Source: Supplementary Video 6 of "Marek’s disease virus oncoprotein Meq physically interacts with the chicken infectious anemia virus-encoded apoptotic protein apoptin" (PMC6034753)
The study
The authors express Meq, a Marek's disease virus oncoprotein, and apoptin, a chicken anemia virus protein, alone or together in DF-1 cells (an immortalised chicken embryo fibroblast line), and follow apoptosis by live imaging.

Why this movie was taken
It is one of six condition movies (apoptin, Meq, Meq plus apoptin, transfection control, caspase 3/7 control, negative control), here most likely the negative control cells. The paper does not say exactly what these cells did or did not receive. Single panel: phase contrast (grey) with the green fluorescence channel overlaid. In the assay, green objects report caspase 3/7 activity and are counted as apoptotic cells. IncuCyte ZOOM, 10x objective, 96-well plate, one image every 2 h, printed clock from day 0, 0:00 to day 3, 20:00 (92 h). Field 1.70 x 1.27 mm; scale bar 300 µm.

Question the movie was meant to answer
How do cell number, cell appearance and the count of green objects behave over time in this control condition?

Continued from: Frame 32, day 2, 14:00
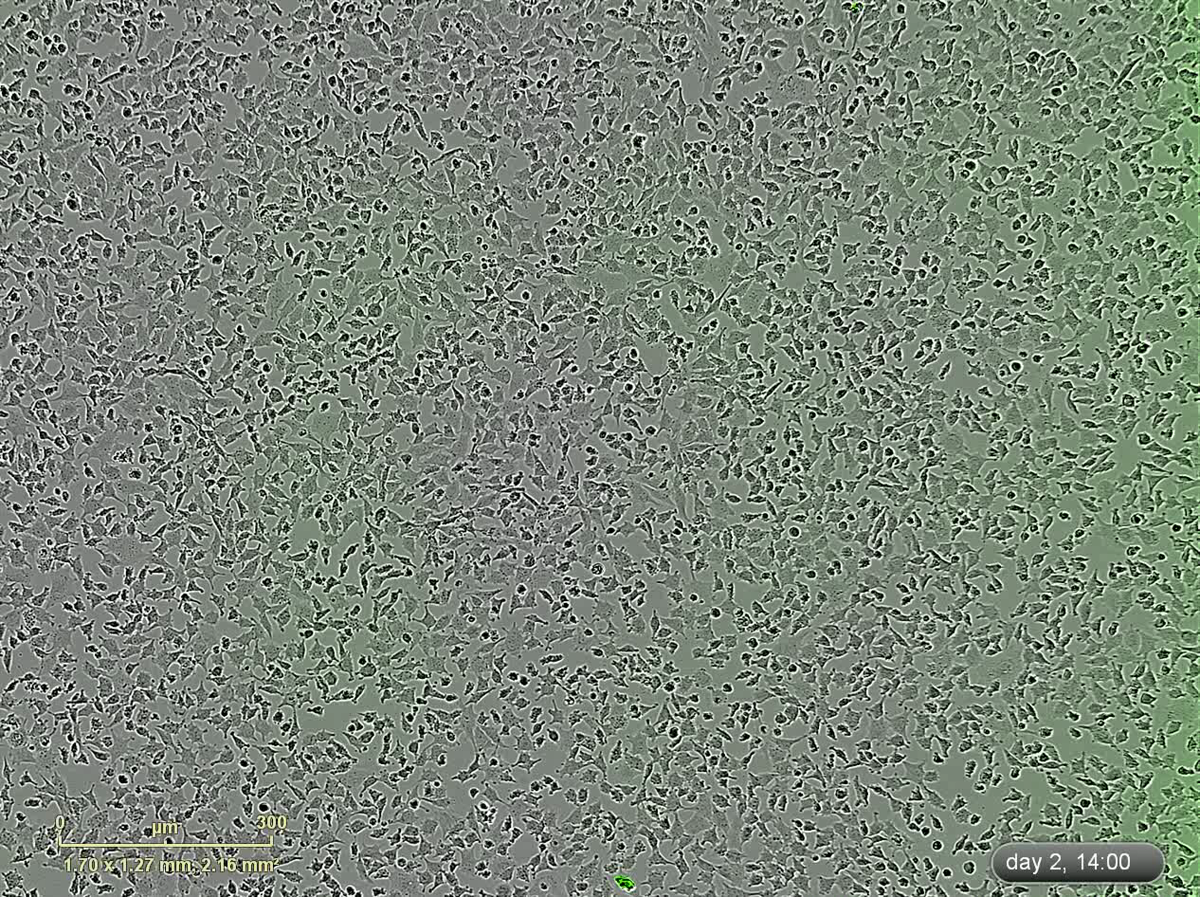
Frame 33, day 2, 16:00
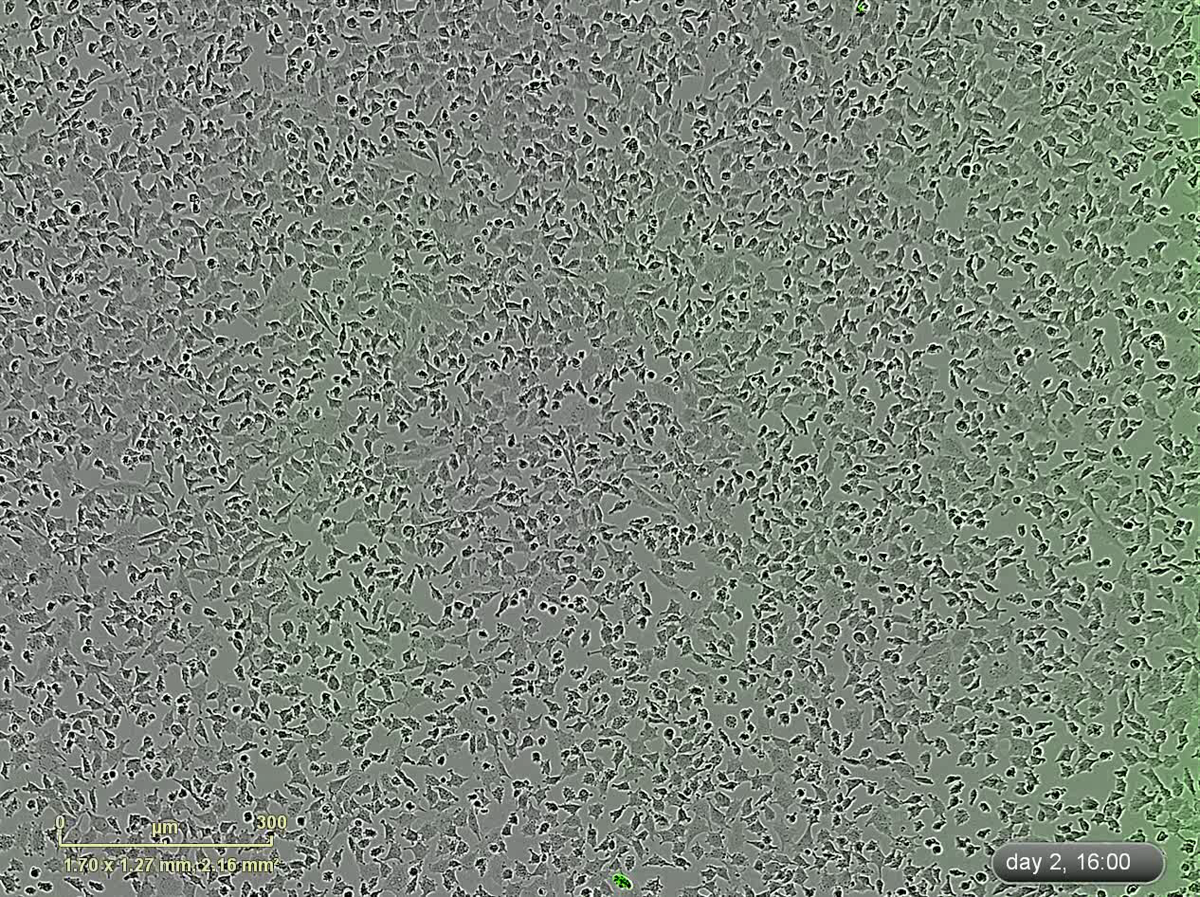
The fibroblasts stay retracted, with no clear further loss of spread area, but they are still moving. Most remain short, angular or knobbly at 16:00, and their numbers look similar. In the close-up, the gaps and small cell groups are rearranged: some open patches fill while others appear nearby. The two reporter-positive objects stay within several micrometres of their earlier positions, so a field shift cannot account for this. The cells are probably still forming and releasing adhesions and extending short protrusions, which takes ATP and a working actin cytoskeleton. The contracted population therefore looks largely alive, with tension outweighing spreading.

Smooth round cells and close pairs again appear at changing places, consistent with some continuing division. Knobbly clumps persist, and some could be loosening or dying cells.

No new cell shows caspase activity. The upper object looks slightly dimmer, but the field border may cut it off. Baseline executioner activity remains near zero after about 18 h of retraction.

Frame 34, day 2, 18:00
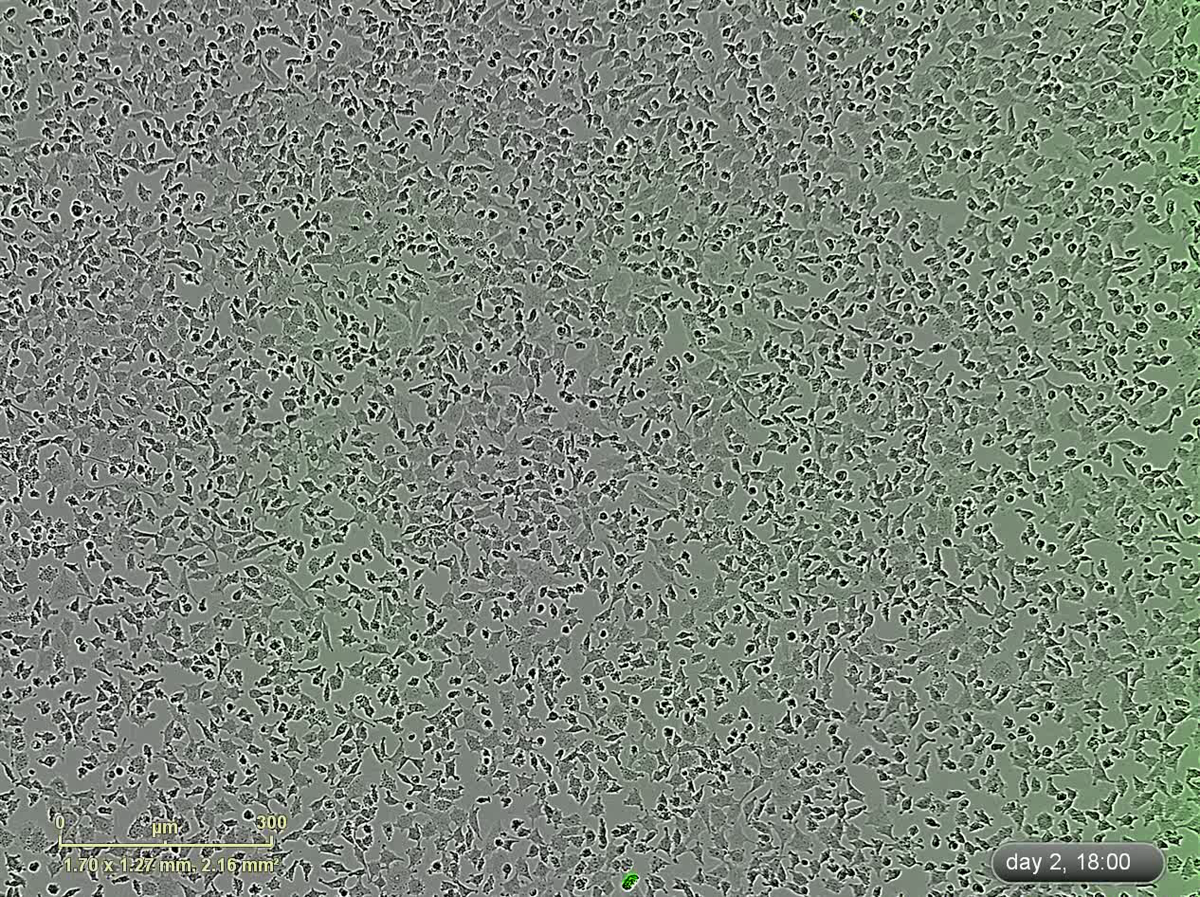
The fibroblasts hold their contracted state with little net change, now about 20 h after retraction began. At 18:00 most are still short, angular or knobbly, with similar numbers and similar bare substrate between them. Pointed corners and a few broad, granular sheets show that many cells keep some adhesions. Individual cells change shape and neighbours, so the earlier reading of a contracted but largely living population still fits. Motility looks limited, though: in the close-up, one large gap and the compact clump on its border persist in almost the same place. That clump is unlikely to be mitotic, since division should be over sooner; its cells are probably loosely attached or dying, but without caspase signal.

Smooth round cells still appear at new positions, so some division may continue. No new cell becomes reporter-positive. The upper object looks dimmer although it now sits farther inside the field, so the border does not explain its weakening. Its brightness has varied from image to image before, and one dim image cannot separate fading from a turn of the cell or a small focus change. Executioner activity stays at baseline.

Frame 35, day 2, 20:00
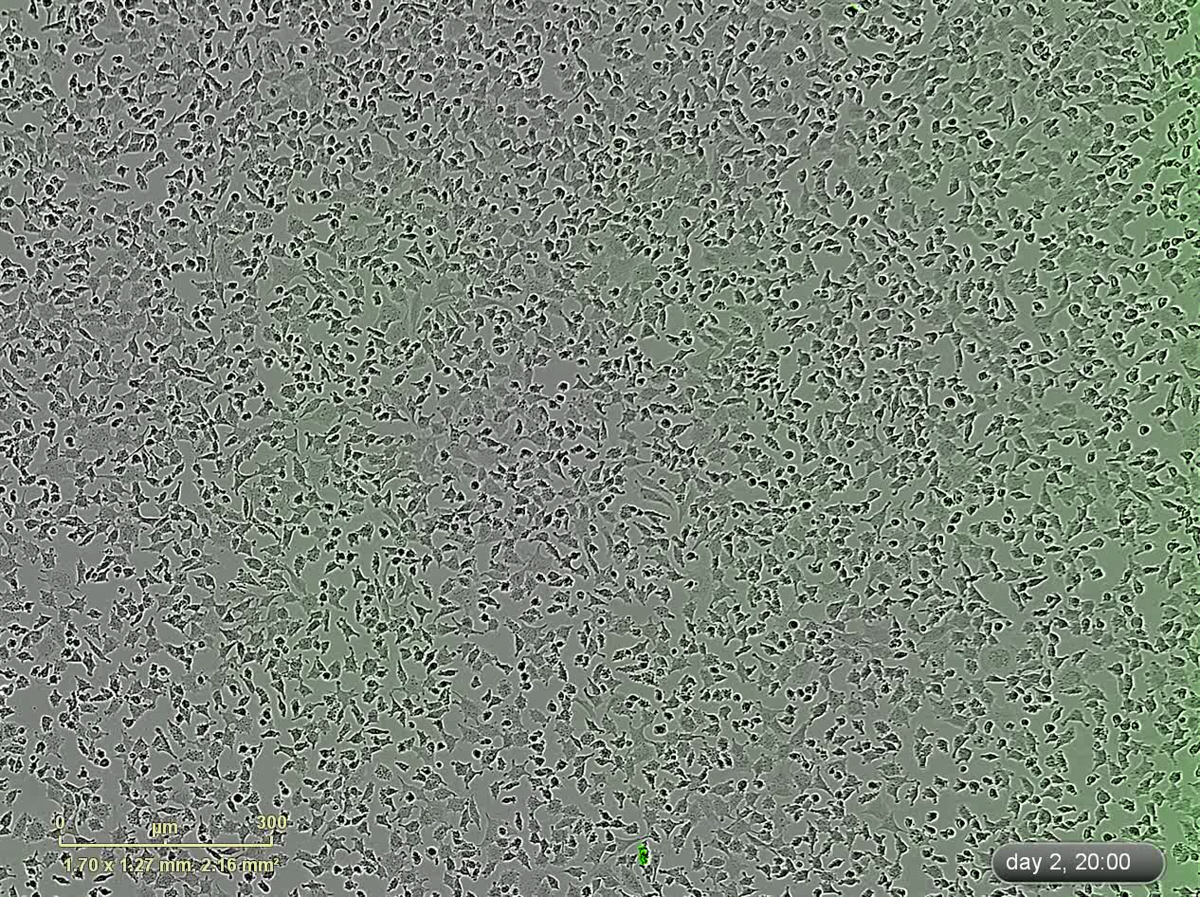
The fibroblasts lose a little more spread area about 22 h after retraction began. Most are still short, angular or knobbly and similar in number, and bare substrate grows by roughly a third, from about 2.4 to 3.2% of the field by a conservative estimate. The close-up keeps some landmarks, including what is probably the same broad, granular cell, while smaller neighbours change shape and gaps redistribute around it. This fits cells that still turn over adhesions and protrude locally, but whose contractile tension or weakened attachment keeps shrinking their footprint. Smooth round cells appear at new places, so some division may continue, though some could be loosening.

No new reporter-positive cell is evident. The upper object is at least as bright as at 18:00, so its dim appearance then was probably fluctuation or focus. It moves only with the field. The lower object moves about 40 µm, more than the field shift of about 15 µm, and turns, consistent with a loose remnant being dragged. Slow, continuing retraction still brings no detectable rise in executioner caspase activity.

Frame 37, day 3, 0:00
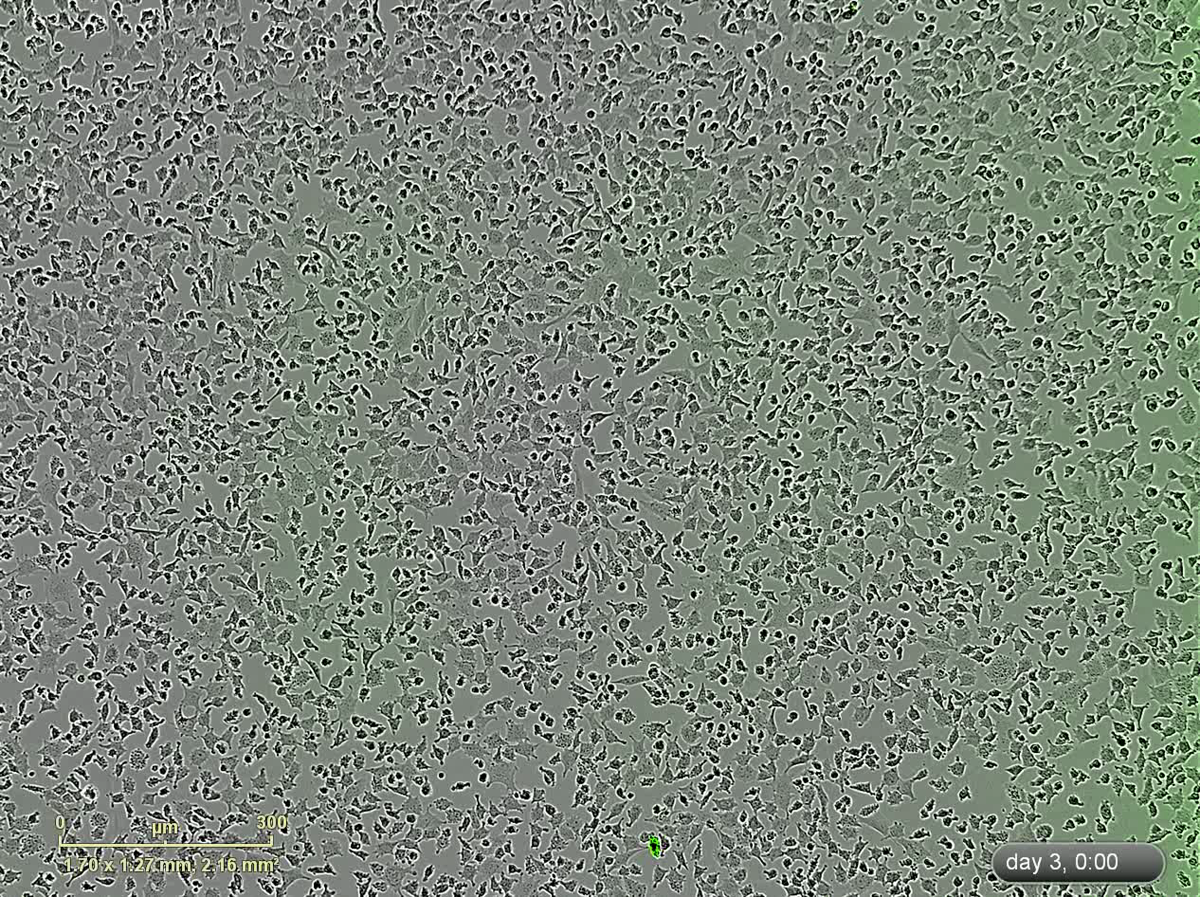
The fibroblasts are still contracted about 26 h after retraction began, with at most slight further shortening. A few slim spindles remain at 22:00, but by day 3, 0:00 the close-up is mostly short, angular or knobbly cells with bare substrate between them. Cell numbers look similar, so there is no sign of mass detachment. The broad, granular cell persists, shifts a little and looks flatter and more angular than at 20:00, so at least some cells still remodel their edges and hold adhesions. Retraction is therefore uneven across the population, as expected if cells differ in contractile tension or attachment. Smooth, round cells remain at changing places, but mitosis and loosening cannot be separated here.

No new cell is clearly caspase-positive. The lower object looks larger at 0:00 and has moved relative to the upper one, consistent with a loose remnant turning or being dragged rather than a new death. The upper object is faint again at the field border. Prolonged contraction remains uncoupled from detectable executioner activity.

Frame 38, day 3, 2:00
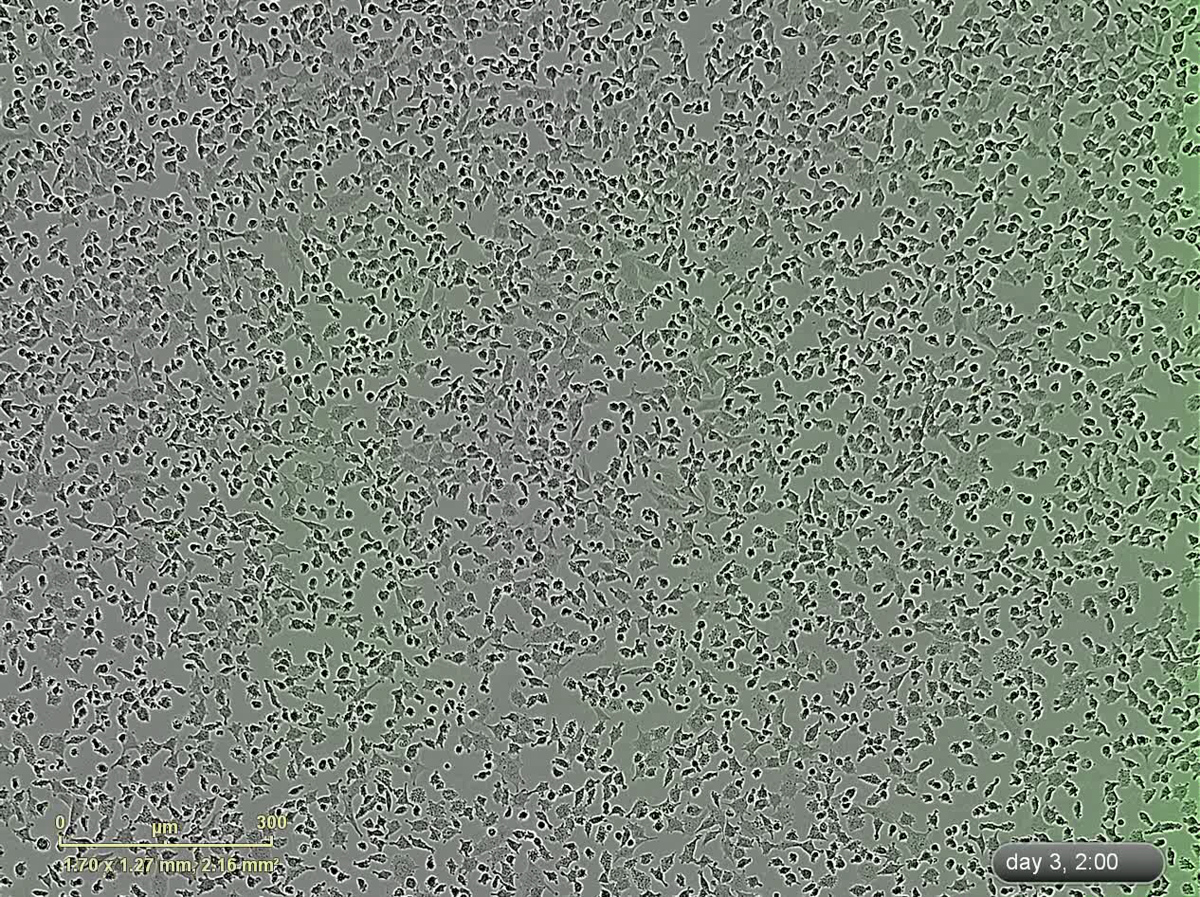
The fibroblasts contract noticeably between 0:00 and 2:00, about 28 h after retraction began. Bodies become more compact and knobbly, and bare substrate grows from about 4 to more than 5% of the field, a larger step than in earlier 2 h intervals of this retraction. The movies of the other five conditions also show a small pulse of compaction at 2:00, so part of this step probably comes from a plate-wide disturbance such as cooling or handling, added to this well's own slow decline in spreading. Numbers look similar, so the sheet is not detaching. In the close-up, several broad, granular cells stay in nearly the same relative places while smaller neighbours round up and regroup. Flat cells therefore still hold stable adhesions, while compact ones, probably with weaker attachment or higher tension, give way more easily. Smooth round cells are now poor evidence of mitosis.

No reporter-positive object is visible now. The flat cells indicate a field shift of only about 15 µm, enough to hide the upper object but not the lower one, which was well inside the field. The lower object has probably drifted away or left focus, supporting a loose remnant. It has vanished and returned before, so this may not be permanent. Executioner activity shows no rise.

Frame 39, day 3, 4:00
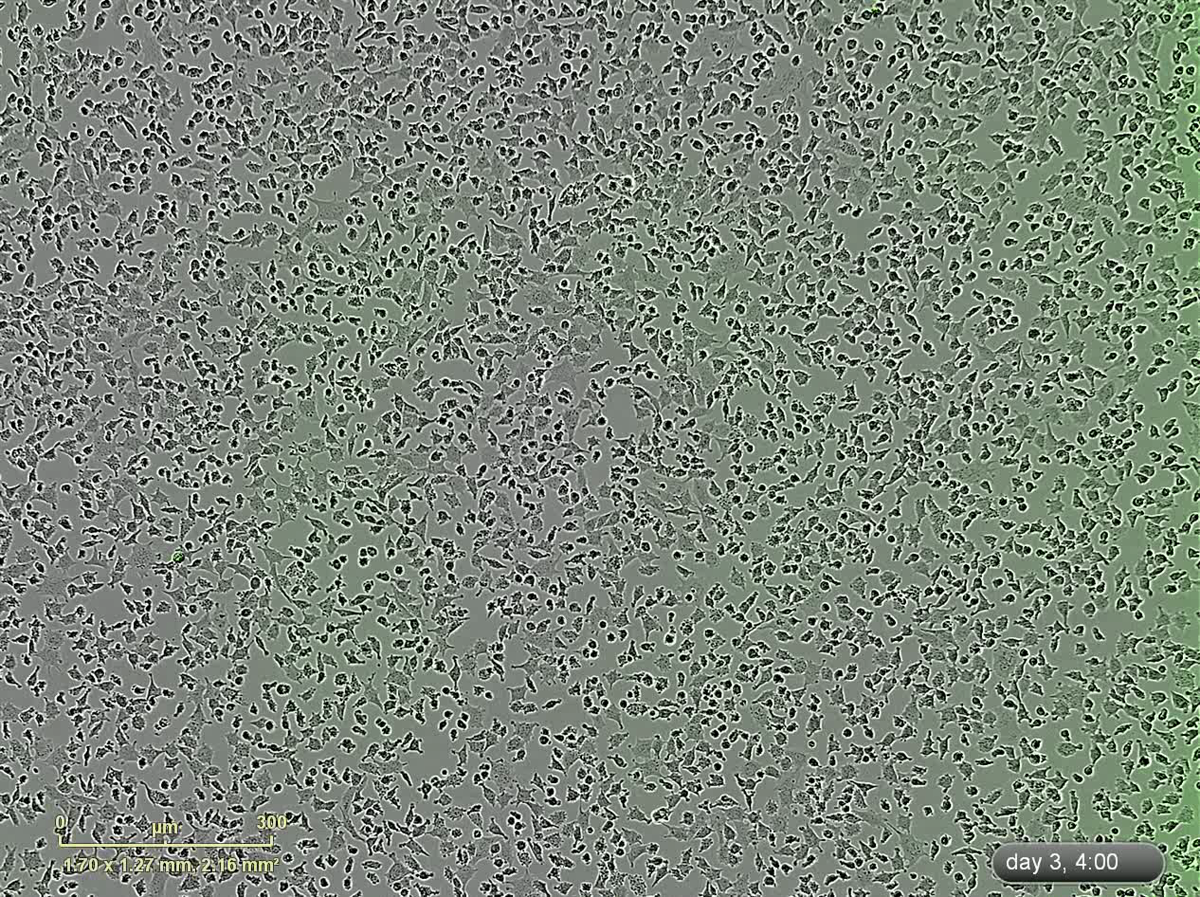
The fibroblasts relax slightly, about 30 h after retraction began. In the close-up, more cells at 4:00 are pale, granular and star-shaped, with pointed corners, and two broad cells seen at 2:00 are in nearly the same places, one looking wider. Bare substrate and the area of compact bodies both fall a little. The same small rebound appears in the movies of the other conditions after their shared pulse of compaction at 2:00, so it is best read as recovery from that brief disturbance. Cells would re-extend protrusions and rebuild some adhesions, but the longer retraction is not reversed: compact neighbours and bare gaps remain common. Numbers look similar, with no sign of mass detachment.

The upper-edge reporter-positive object is back, supporting a field shift as the reason it was missing. A second, dimmer positive object lies among cells in the lower left, where nothing was positive at 2:00. Its signal coincides with a granular, compact cell, and it is rounder and much dimmer than the elongated lower-edge body, so it is more likely a cell that has newly become positive than that remnant carried in. It is one among more than a thousand cells, so contraction still brings no general rise in executioner activity.

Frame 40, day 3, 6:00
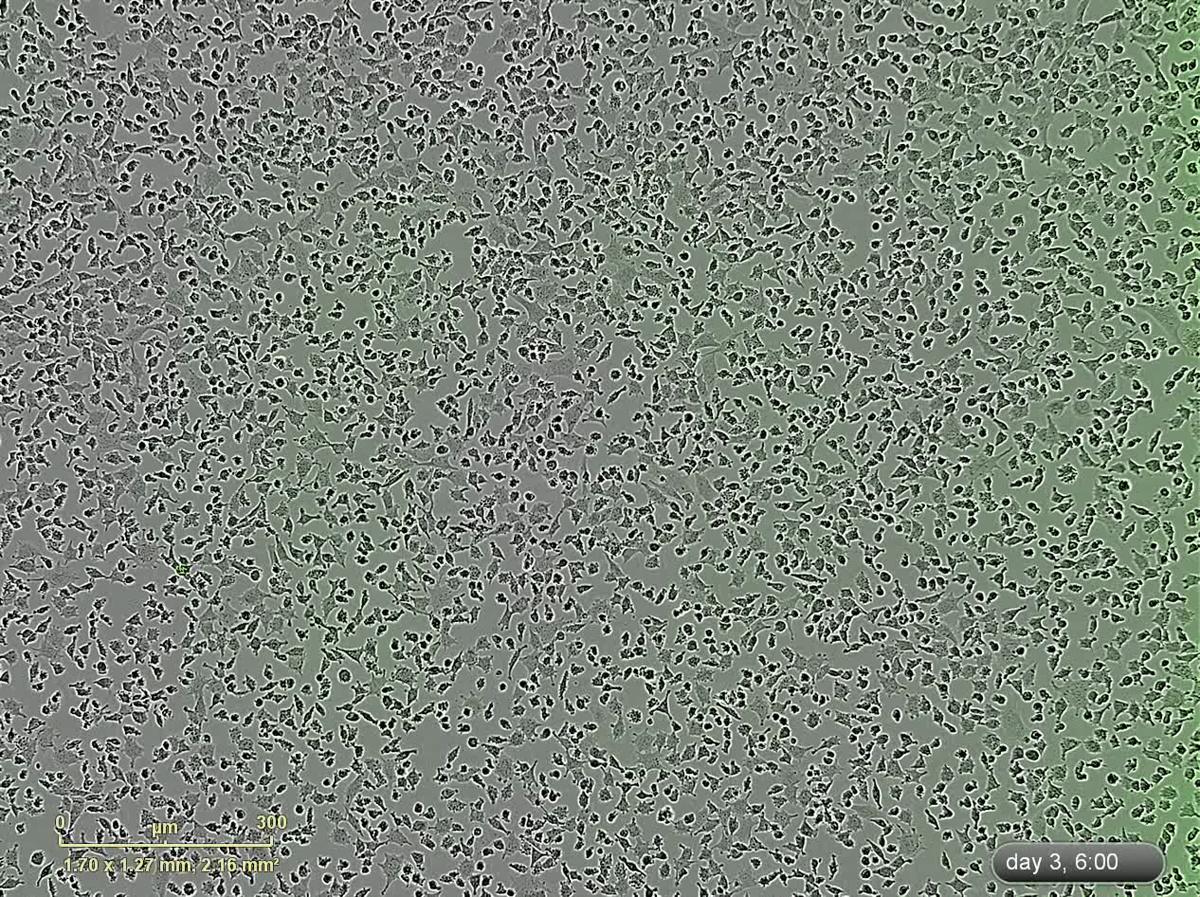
The fibroblasts resume their slow retraction about 32 h after it began, and the slight relaxation at 4:00 does not spread through the population. At 6:00 the close-up still has pale, granular cells with drawn-out corners, and a few broad, star-shaped ones reach into open substrate. Across the field, however, compact bodies take up slightly more area again and bare substrate is back to about its 2:00 level. One pointed, flat cell is probably the same as at 4:00, almost unmoved, while compact neighbours regroup around it. Some cells therefore still protrude and hold adhesions against contractile tension, but the sheet is not recovering. Numbers look similar. Smooth round cells and close pairs leave limited division possible.

The small reporter-positive object in the lower left persists about 20 µm from its earlier place, on a granular cell that now touches pointed neighbours, with about the same total signal. Persistence on a cell body favours a positive cell over a passing speck, though a remnant lying on the cells is not excluded. The upper object is not visible, probably hidden again at the border. Executioner activity shows no general rise.

